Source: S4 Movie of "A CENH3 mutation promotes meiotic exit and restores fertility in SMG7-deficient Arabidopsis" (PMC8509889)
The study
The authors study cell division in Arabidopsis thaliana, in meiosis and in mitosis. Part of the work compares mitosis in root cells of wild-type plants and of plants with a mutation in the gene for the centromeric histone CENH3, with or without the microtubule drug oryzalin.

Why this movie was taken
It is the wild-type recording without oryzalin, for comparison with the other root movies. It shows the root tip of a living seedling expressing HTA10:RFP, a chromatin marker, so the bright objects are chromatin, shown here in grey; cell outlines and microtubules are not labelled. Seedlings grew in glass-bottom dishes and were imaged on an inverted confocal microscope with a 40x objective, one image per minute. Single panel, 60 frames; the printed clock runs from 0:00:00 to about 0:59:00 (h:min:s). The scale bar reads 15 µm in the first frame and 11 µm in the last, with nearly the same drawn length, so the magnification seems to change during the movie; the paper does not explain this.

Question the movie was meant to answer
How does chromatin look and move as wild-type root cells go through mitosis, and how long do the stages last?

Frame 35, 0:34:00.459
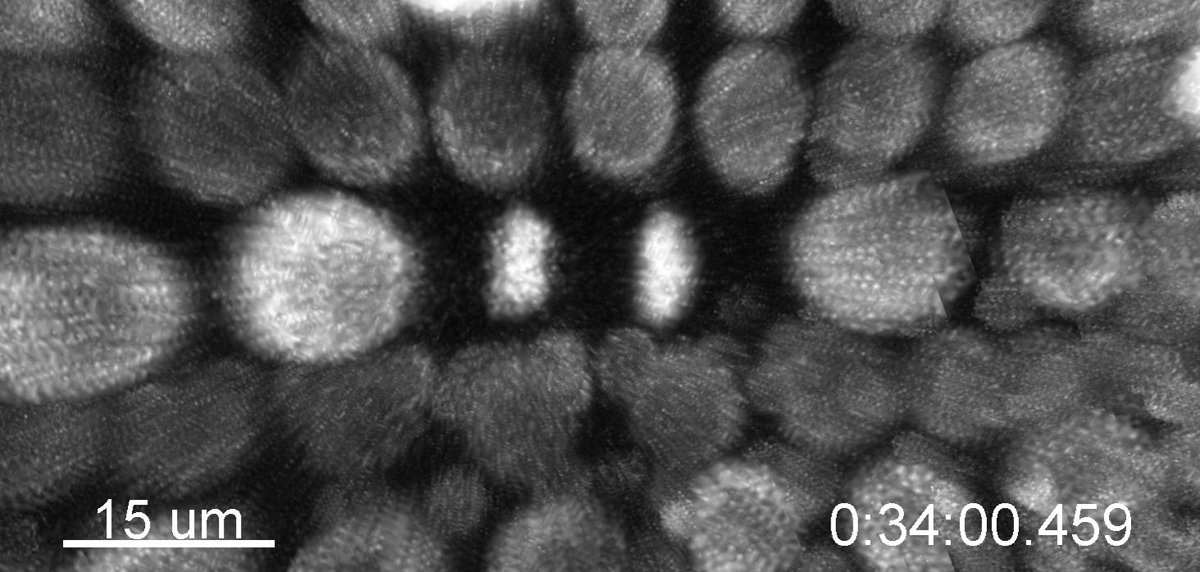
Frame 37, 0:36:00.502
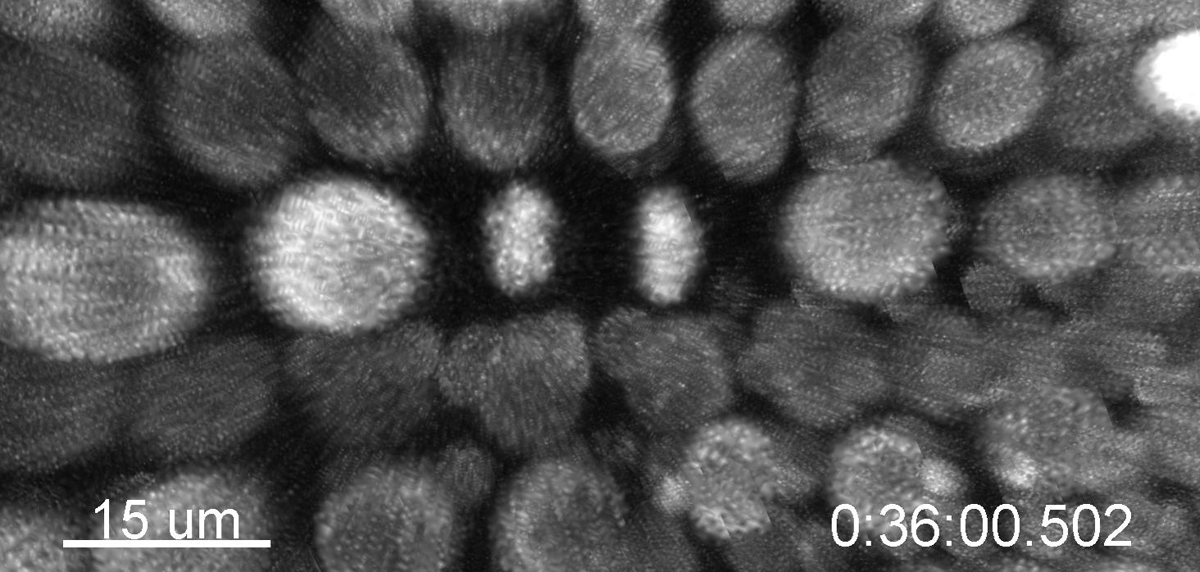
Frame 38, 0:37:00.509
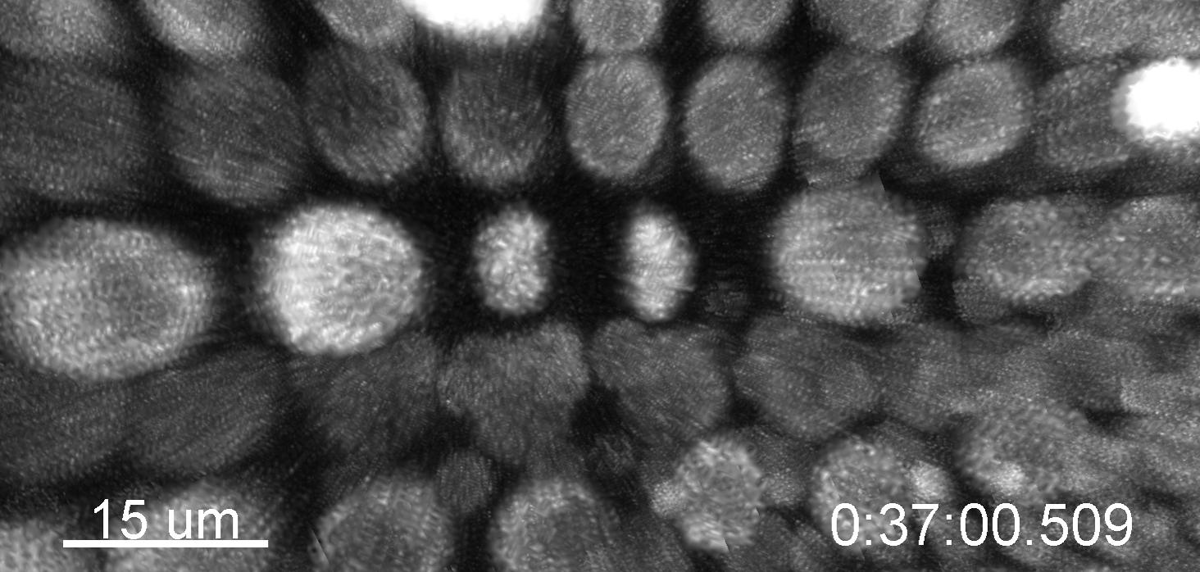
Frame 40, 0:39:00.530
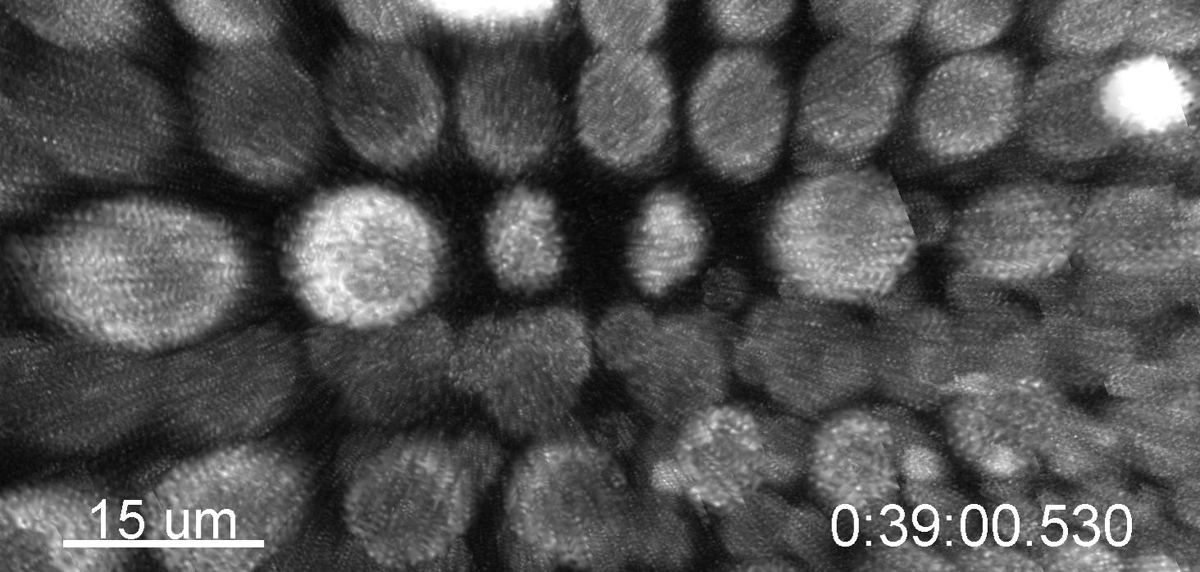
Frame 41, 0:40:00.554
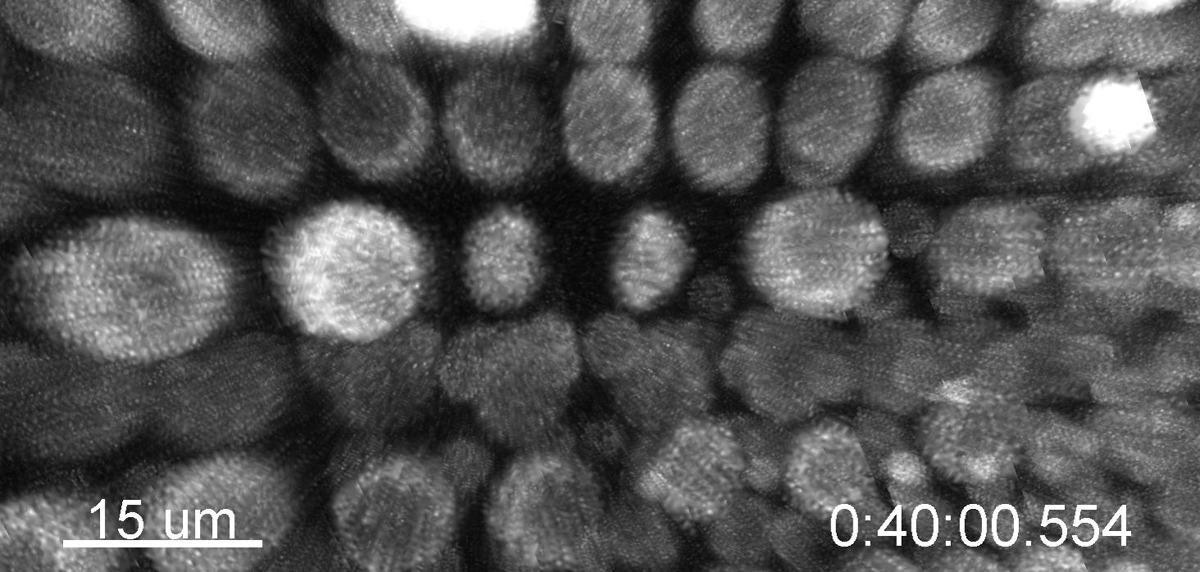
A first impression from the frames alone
Daughter nuclei move far apart after anaphase, ending close to the undivided nuclei at the two ends of the former mother cell. Seen: the anaphase sets stop separating near 30 min and hold until 34 min. The daughters then part again while they decondense. By 48 min the dark gap between them is wide, and each is much closer to the undivided nucleus beyond it. Their raw image separation grows by about a quarter (my estimate) while the spacing of nuclei in the unclipped row above shrinks slightly, so zoom does not explain it. Inference: if cells in this file have similar lengths, both nuclei pass the middle of their new half-cells and approach the old end walls. Kinetochore pulling should be over by then, so this looks like a second transport step. Phragmoplast expansion, microtubules from the new nuclear envelopes or actin could drive it. Post-cytokinetic nuclear migration is known in plant cells, but wild-type timing with a distinct pause would be a useful baseline for the CENH3 and oryzalin movies.

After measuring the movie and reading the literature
Sister nuclei part twice in one root cell
In the one complete division of an untreated wild-type Arabidopsis root cell in this movie, the sister nuclei stop after anaphase and then, about eight minutes after separation began, move a further 45% apart over about ten minutes; what drives this is not tested.

What is missing first: no marker for microtubules, actin or walls, no drug added after anaphase, and only one untreated wild-type division that can be followed to the end. The cause is therefore untested.

When a root cell divides, its chromosomes are pulled apart in a few minutes and become two nuclei. The source paper ends its timing at the chromatids' 'final position'. In this cell it is not final. The view's zoom drifts and its scale bar is unreliable, so I used undivided nuclei as rulers. Four static spacings keep their proportions within 2%, while the daughters' separation grows 42-48%. The raw 25% seen by the first reader is real but too small. A perspective-insensitive cross-ratio and a second centroid method agree. After anaphase starts near 27-28 min, separation is flat from about 31 to 35.5 min, rises for ten minutes, then levels and eases slightly back. Both daughters move outward. Growth of the cell, clipping and depth tilt do not account for it.

In the cenh3 movie the sisters recoil until they touch, then part again, ending beyond their anaphase distance: about 22-28% past frame 35, less against the frame-36 maximum. So a second step appears in 2 of 2 untreated movies, one cell each, with a clear recoil only in cenh3.

Other evidence narrows the claim. In the oryzalin cell I first read the second step as absent. Against static references it falls and then recovers by 16-22%, ending close to its anaphase value, a few percent below or above depending on the reference. That is weaker than without drug, but it is one cell, which also seems to have less room. The cenh3-plus-oryzalin cell has no anaphase. A further cell in Fig 9C shows telophase nuclei no farther apart than in late anaphase, at an unstated time. The movement may thus vary between cells, and nothing here establishes that it needs microtubules. Whether nuclei pass the middle of their half-cells is inferred from neighbour spacing.

The paper does not plot or mention this in the passages read; Fig 9D stops early in the second movement. The nearest paper opened, PMC7866812, shows well-separated daughter nuclei in fixed root cells at the same stage. What remains new is the live time course with a pause. Nuclear repositioning around plant cytokinesis is ordinary in kind, so I score this modestly. Sister distance in many cells, with wall and microtubule markers and oryzalin added after anaphase, would decide.

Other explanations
1) Zoom or perspective. Against: static pairs within 2%, cross-ratio changes, view zooms out. About 2%.
2) Division axis tilted in depth during the pause. Against: a 31% hidden length needs about 46° tilt; the right plate is 47 px by 107 px, limiting tilt to about 26° and hidden length to about 10% (calculation). As sole cause about 3%; a minor share is possible.
3) Clipping by the volume edge. Against: it trims the outer side of the right daughter and would reduce separation; the left daughter moves too. About 2%.
4) Swelling with inner faces fixed. Against: the inner gap grows 73 to 95 px despite zoom-out. Contributory only.
5) Whole-cell elongation. Against: flanking spacing relative to other rows unchanged. About 2%.
6) Mechanism rival: passive relaxation, cell-plate spacing or vacuole rearrangement rather than active transport. Not excluded.
7) For the weak S6 movement: the S6 cell may simply have less room. The nuclei beside the pair are about 2.2 reference diameters apart in S6 against about 3.2 in S4 (my ratio; the left S6 marker is a bright nucleus beside the file). This competes with an oryzalin effect.

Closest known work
Nearest opened: PMC7866812 (passages). Fixed Arabidopsis root cells, same tissue and stage, wild-type daughter nuclei 'well-separated' in cytokinesis; no time course. What is left as new is only a live, zoom-corrected time course with a pause, in one wild-type and one cenh3 cell.
Others opened as keyword passages: PMC2490694, BY-2 cytokinesis live, actin near daughter nuclei, measures the cell plate; PMC4378638, BY-2 pre-mitotic nuclear migration with KCH; PMC8512303, stomatal lineage, passages found are pre-division; PMC4700127, EB1c in root mitosis, no sister distance in the passages seen; PMC7296145 and PMC9971157, nothing relevant.
From memory only, untested: post-mitotic nuclear movement by kinesins in moss, Muroyama 2020 in stomata, and classical accounts of sister nuclei moving during phragmoplast stages.

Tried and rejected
- 'Oryzalin abolishes the second step', my first reading: withdrawn. In S6 separation over two references goes 0.30-0.32/0.60-0.61 (frames 37-39), 0.27/0.53-0.54 (frames 43-47), about 0.31/0.65 (frames 55-60), with 0.34/0.71 in the last frame. By reference diameter it is about 0.69, 0.56, 0.65. So it falls and partly or fully recovers.
- S5 reference LN-UP: unreliable, its ratio to another static pair drifts 0.66 to 0.52; the other two references used. S5 and S6 references are noisier than those in S4.
- Scale-bar calibration; U2-U5 reference; plain watershed in S5/S6, replaced by clustering with hand-placed seeds.
- S7 as control: no anaphase.
- Ten searches found no two-step separation report; titles and abstracts only, weak evidence of absence.

